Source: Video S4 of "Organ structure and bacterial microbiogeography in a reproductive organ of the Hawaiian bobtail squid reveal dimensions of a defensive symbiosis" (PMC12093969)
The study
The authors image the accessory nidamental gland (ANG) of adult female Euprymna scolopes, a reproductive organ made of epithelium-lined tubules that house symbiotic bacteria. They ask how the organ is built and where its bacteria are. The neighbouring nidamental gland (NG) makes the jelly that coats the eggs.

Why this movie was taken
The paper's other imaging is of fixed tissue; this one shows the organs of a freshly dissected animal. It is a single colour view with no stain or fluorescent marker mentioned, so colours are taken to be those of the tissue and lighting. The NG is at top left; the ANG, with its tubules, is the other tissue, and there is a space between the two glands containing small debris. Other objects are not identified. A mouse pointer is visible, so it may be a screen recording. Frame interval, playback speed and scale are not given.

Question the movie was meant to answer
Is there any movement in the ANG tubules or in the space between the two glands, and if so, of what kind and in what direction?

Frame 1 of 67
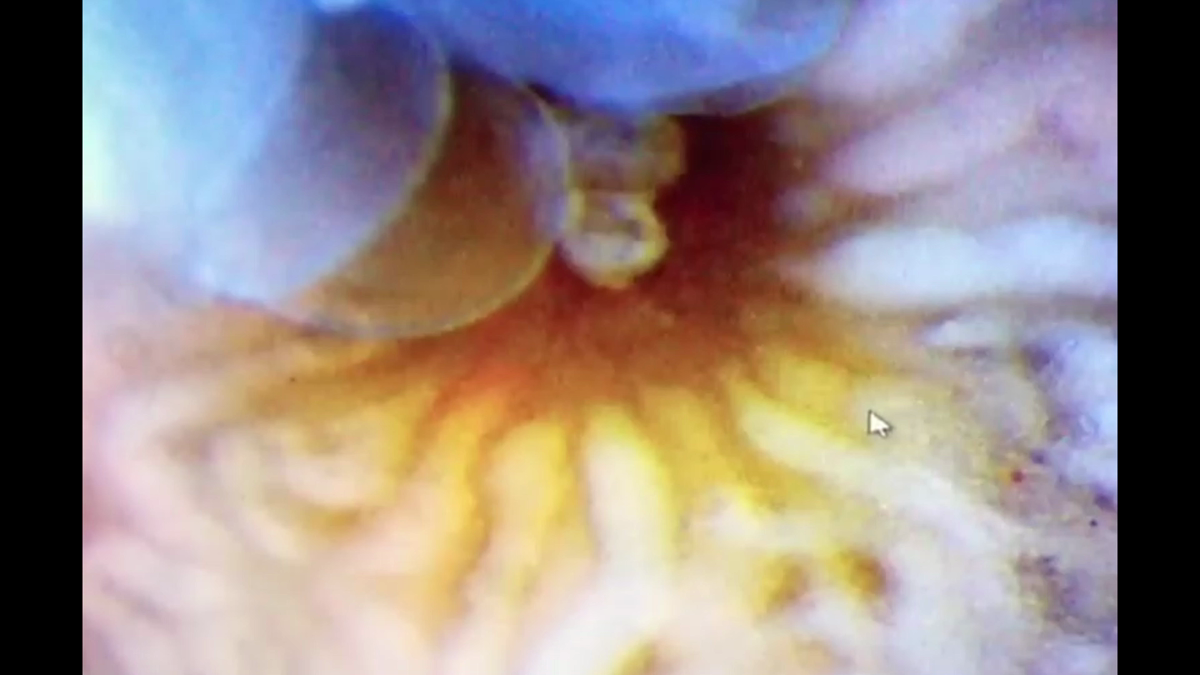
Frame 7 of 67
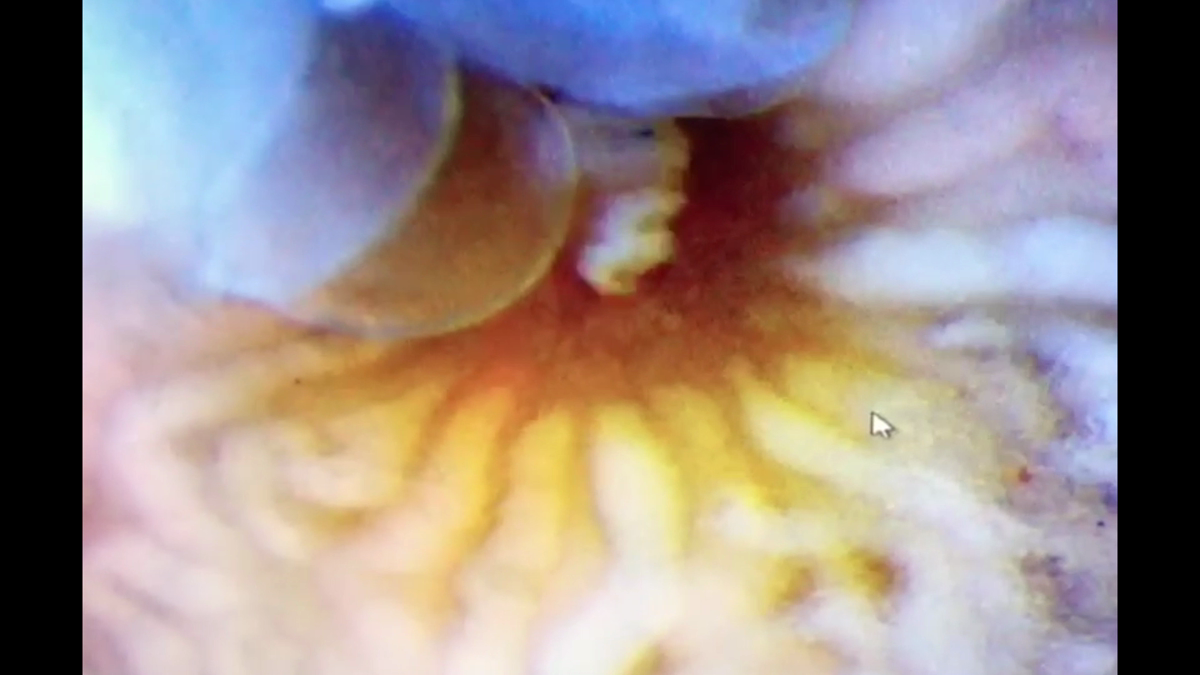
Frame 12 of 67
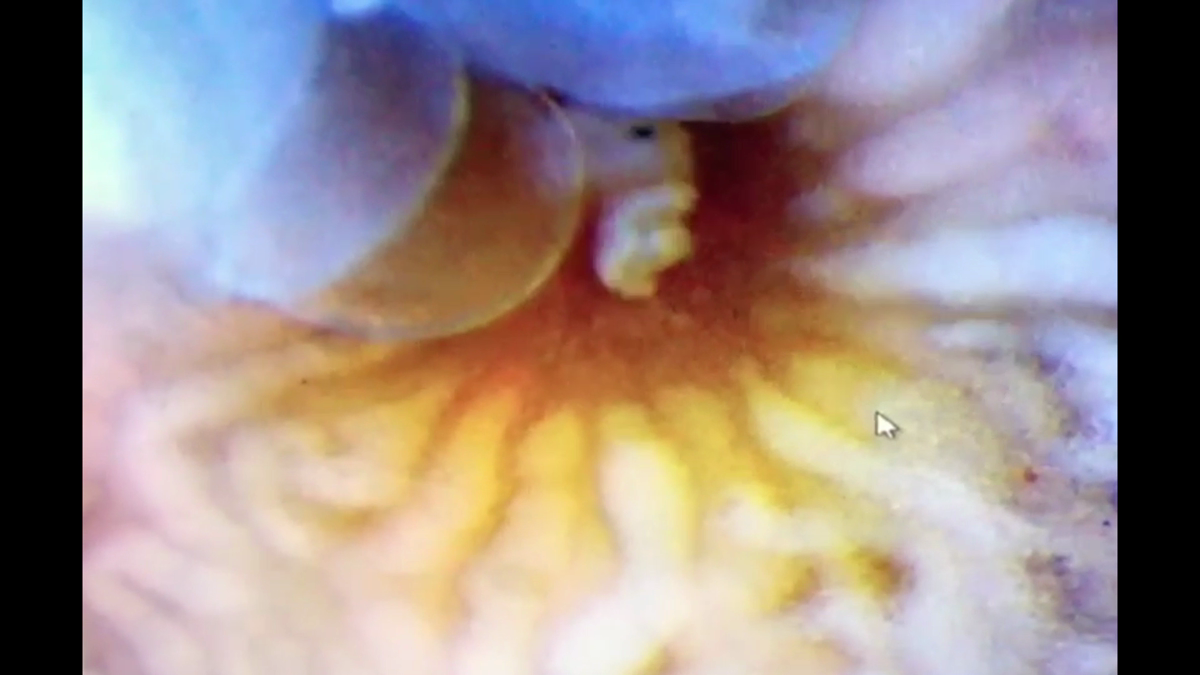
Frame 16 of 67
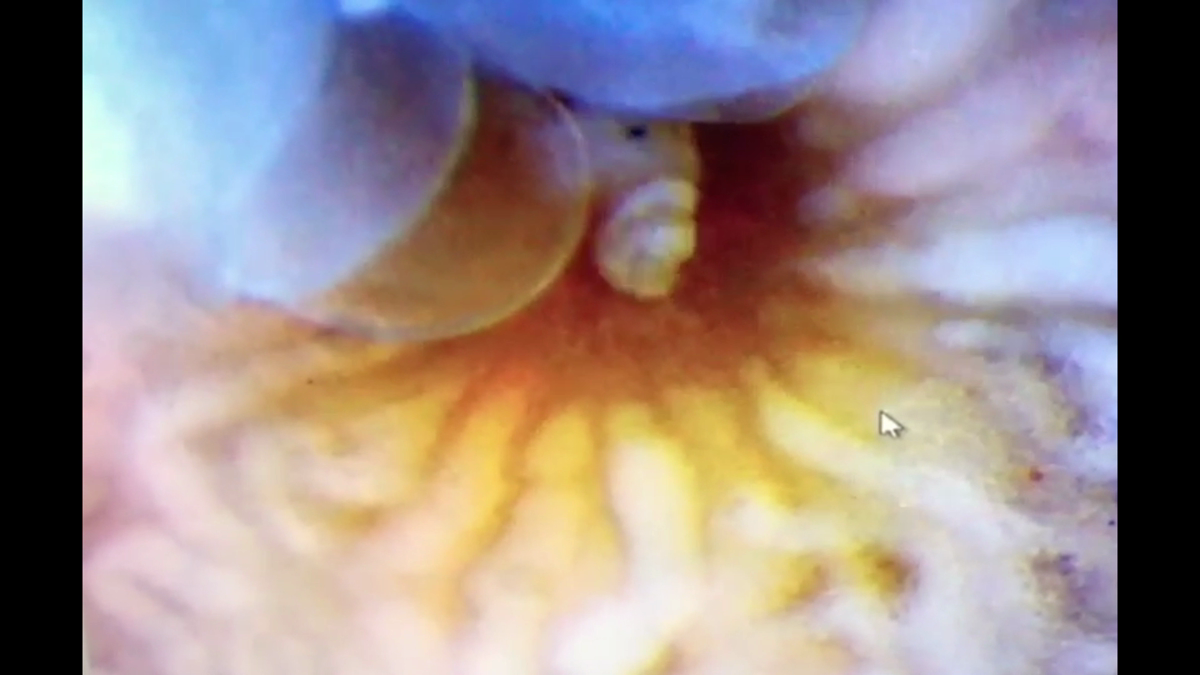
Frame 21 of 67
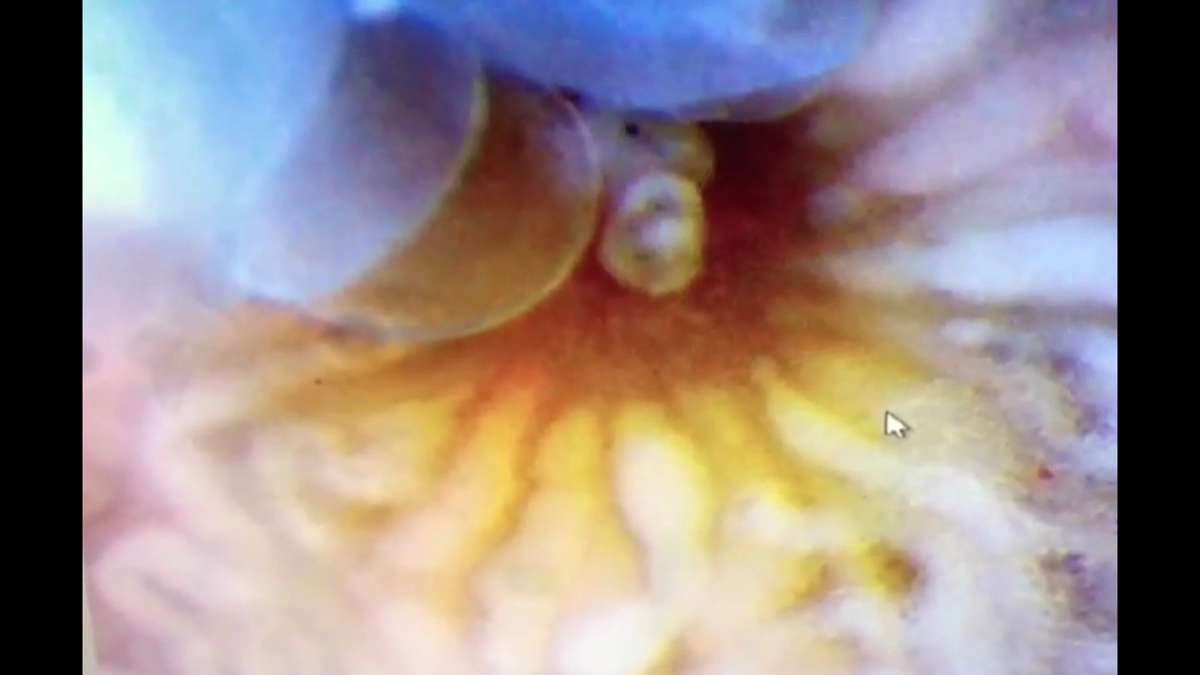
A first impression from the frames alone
Individual tubules squeeze locally and out of step, often toward the recess. Frames: the pale tubule has a bulb and neck in 2-10 and is slim at its inner end by 14-16; the central one pinches off a bulb by 27-29; the one two along has a waist at about 57 and a terminal bulb and neck by 59-67. A shared camera movement cannot make different tubules narrow at different times. Established: narrowing ahead of a refilled stretch is how peristalsis looks. Inference: each tubule may have its own contractile wall and pacing, so tubules with different bacteria could empty independently. No muscle, flowing contents or release is resolved.

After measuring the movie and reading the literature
Neighbouring symbiont tubules pinch at different moments
In one freshly dissected bobtail squid, up to four neighbouring bacteria-housing tubules pinch at different moments, one of them twice, but the movie does not settle whether their contents move toward the exit or back.

No test of cause is possible here: no muscle stain, drug, luminal tracer, frame rate or second animal. The flow test for direction was run and did not settle it.

The accessory nidamental gland stores symbiotic bacteria in separate tubules that open into a space beside the nidamental gland. The authors report peristaltic motion that appears to push contents toward this space. The first reader added that single tubules squeeze locally and out of step.

Local narrowing is firm in two of four tubules. The view drifts, but the mouse pointer drifts with it, so that is a property of the recording. After registration, the central tubule narrows just outside its inner bulb from 63 to 31 px by frames 26-29, opens to 74 px, and narrows again to 32 px in frames 49-57. Translation-only registration gives the same values within 2 px. The same tracer on a structure not expected to contract wanders by 12 px, well below these swings. The pale tubule loses its inner bulb between frames 11 and 16, from 75 to 48 px, while its waist fills. The neighbour, and the tubule two along, visibly form waists at about frames 12-28 and from 57, but their measured changes are close to the 12 px error and passive pushing is possible.

The event times differ in all four by eye. That supports "not simultaneous". It does not show independent pacing: the picture refreshes every four or five frames, leaving about 14 time points, and three tubules give one event each. One signal sweeping round the recess would look similar.

Direction is open. The first central pinch looks inward, as the inner bulb swells. Later the inner area falls by 2,150 square pixels while the outer area gains 1,810, which could be backflow, or release with refilling from behind. Optical flow recovered a synthetic 6 px shift, but at this exchange found little movement, with 2.5 px toward the recess in the outer part, against backflow. Only frames 51-56 showed clear outward movement, 7.5 px, perhaps of the wall. I therefore lowered the two-way reading to 0.2.

The paper's Figure 8 shows one-way deposition; Figure 3 is fixed anatomy. The nearest outside case is mouse seminiferous tubules, with spontaneous contractions, one-way or two-way content movement and passive shifts by neighbours. What remains new is modest: different timing between neighbours and repeated pinching at one place in one tubule. Emptying by bacterial type is untested. Timed recording with luminal beads, plus actin staining, would decide.

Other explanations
1. Recording drift: moves the pointer too; cannot give opposite width changes inside one tubule, and two registrations agree for the central tubule. About 0.03 as the cause of the central pinches.
2. Tilt, focus or edge-finding error: sharpness is flat, but the matched control wanders 12 px. It cannot explain the central tubule; it could explain much of the measured change in the neighbour and orange tubules. About 0.05 for central, 0.25 for those two widths.
3. Passive displacement by a neighbour, the NG or handling: known to mimic contraction in mouse testis tubules. About 0.25 for the neighbour and orange tubules, about 0.1 for central.
4. Compression: makes changes stepwise, but necks and bulbs persist over several refreshes. About 0.02.
5. Handling, ethanol or dying-tissue spasm: not excluded (anaesthesia and decapitation). Affects function, not reality.
6. One signal sweeping round the recess instead of separate pacing: not excluded.

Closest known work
Nearest: PMC12093969, the source (opened): same movie, peristalsis toward the space already reported. Left as new: neighbouring tubules narrow at different moments, one pinches twice at about the same place, and direction is less certain than stated.
PMC7840184 (opened by keyword): mouse seminiferous tubules contract spontaneously, content movement can be one-way or two-way by stage, and tubules can move passively when neighbours contract. Same kind of behaviour; differs in organ, and has calcium imaging.
PMC10657463 (opened by keyword): segmental, drug-evoked contraction in human sweat glands.
PMC9410093 (opened by keyword): cuttlefish oviduct peristalsis and main nidamental gland contraction; not ANG tubules.
PMC6934447, PMC8674444, PMC9972975, PMC4337385 (opened by keyword): ANG biology, no tubule contraction in the passages returned. Lagria papers not opened. Older ANG histology was not available.

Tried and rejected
Default phase correlation gave unusable shifts, replaced by template matching. Simple half-maximum widths of the central tubule jumped between edges, replaced by edge tracing. Upper-tubule control unstable, 12-60 px. Weak patch matches for red spot and lower-right tissue. Content flow: positive control passed, real result inconsistent, so backflow was downgraded. The frame 42-51 flow steps are dominated by whole-tissue movement that the control patch also shows. Wave speed, phase and a wave ordered round the recess were not calculated: unknown frame rate, stepwise refresh, too few events.

